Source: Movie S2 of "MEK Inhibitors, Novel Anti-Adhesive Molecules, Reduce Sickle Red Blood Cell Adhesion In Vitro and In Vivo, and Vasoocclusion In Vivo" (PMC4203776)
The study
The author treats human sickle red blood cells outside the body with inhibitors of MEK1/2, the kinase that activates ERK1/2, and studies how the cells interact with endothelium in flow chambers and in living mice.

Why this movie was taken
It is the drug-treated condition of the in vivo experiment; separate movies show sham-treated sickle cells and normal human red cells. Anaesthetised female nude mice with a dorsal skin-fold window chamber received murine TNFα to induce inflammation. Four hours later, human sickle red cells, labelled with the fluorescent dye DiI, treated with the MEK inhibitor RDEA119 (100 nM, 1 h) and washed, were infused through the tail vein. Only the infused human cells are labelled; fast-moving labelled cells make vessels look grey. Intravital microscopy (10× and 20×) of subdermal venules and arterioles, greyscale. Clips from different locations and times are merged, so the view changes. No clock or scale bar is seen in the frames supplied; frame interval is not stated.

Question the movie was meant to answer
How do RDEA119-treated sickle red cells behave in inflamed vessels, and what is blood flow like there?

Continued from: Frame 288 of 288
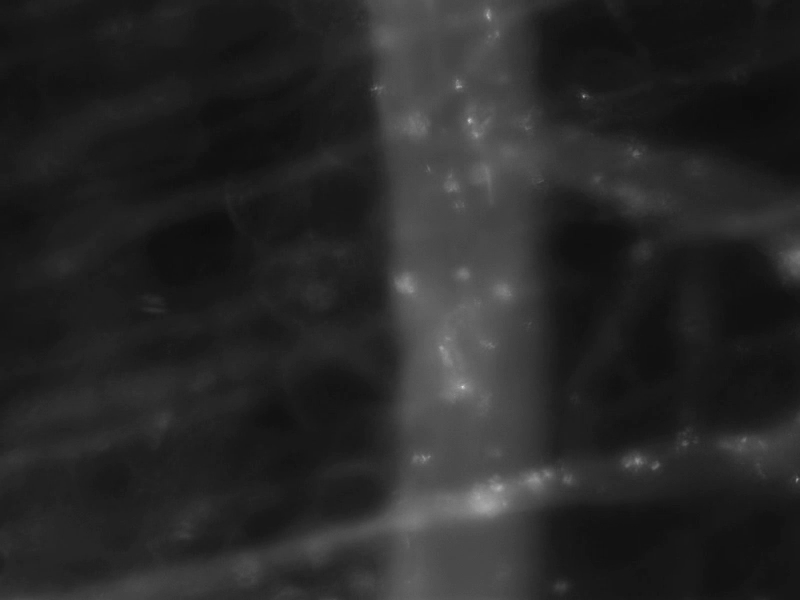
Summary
TNFα-inflamed endothelium can capture circulating sickle red cells; whether they stop depends on adhesion, shear, cell stiffness and vessel calibre. No clock is shown, so times are frame numbers. At the first site (1–92), DiI-labelled, RDEA119-treated cells streaked through a large vessel fed by a draining side branch, so probably a venule, past one cell fixed at its wall. Another slowed abruptly, crept about tenfold slower than the stream (27–42) and rejoined it. Spots were retained in the winding vessels, where some cells lodged and then left (39–57, 79–84). At the second site (93–184), a branch drained labelled groups into a wide vessel while cells in or near its wall stayed put; a new signal lodged beside it from about 104. A finer layer, probably at the same site (185–276), was perfused past retained cells; one cell or small group let go and crept away unevenly. At the last site (277–288), many signals stayed fixed over the trunk and along a crossing vessel, yet streaks ran through both.

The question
The movie answers this well for behaviour, less so for cause. Most RDEA119-treated cells appear to keep moving through inflamed vessels, while a minority are retained, unevenly between vessels, and some holds are reversible. The larger vessels stay perfused at every site, the finer network carries labelled groups, and faint streaks span even the mottled patch at the second site (118, 143–146, 165). No visible vessel-wide blockage develops. The sham-treated movie looks different: it holds several times more fixed labelled signals per field, with chains and clumps in small vessels, and its last site shows little of the diffuse grey of passing cells. That fits less adhesion after MEK inhibition. However, fields, magnification and times were selected and not matched, so it is not a measurement of the effect. The normal red cell movie shows only scattered fixed signals. True flow speed and bound fraction were not measured, and most vessels cannot be assigned as venule or arteriole.

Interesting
1. Retention differs between vessels: very few cells hold in the first large vessel (1–92), but about 26 signals stay over the last trunk (277–288). Endothelial activation, shear or time since infusion could differ. I am fairly sure of the unevenness, not its cause. Timed imaging with VCAM-1, ICAM-1 and P-selectin labelling and measured wall shear would test this.

2. Slow cells are not all alike. The cell in the side recess (13–92) drifted with the unlabelled mouse cells around it, so slow flow explains it. The cell slowed in the large vessel (27–42) and the one that let go (about 210–276) instead moved while other labelled cells streamed by, the latter in fits and starts. Rolling or squeezing is likely for these, but not proven. Adhesion-blocking antibodies, a plasma tracer and a deformability-restoring treatment could separate them.

3. Holds often fail or stay single: cells rejoined the stream (42–48, 82–84), and retained cells rarely gained visible neighbours, the signal beside the second-site trunk (104–129) being an exception. Treated cells may form bonds too weak or few to build a plug. My confidence is low, because the clips are short and unlabelled mouse cells are mostly invisible. Longer matched recordings of sham- and drug-treated cells, with leukocyte and platelet labels, would test this.

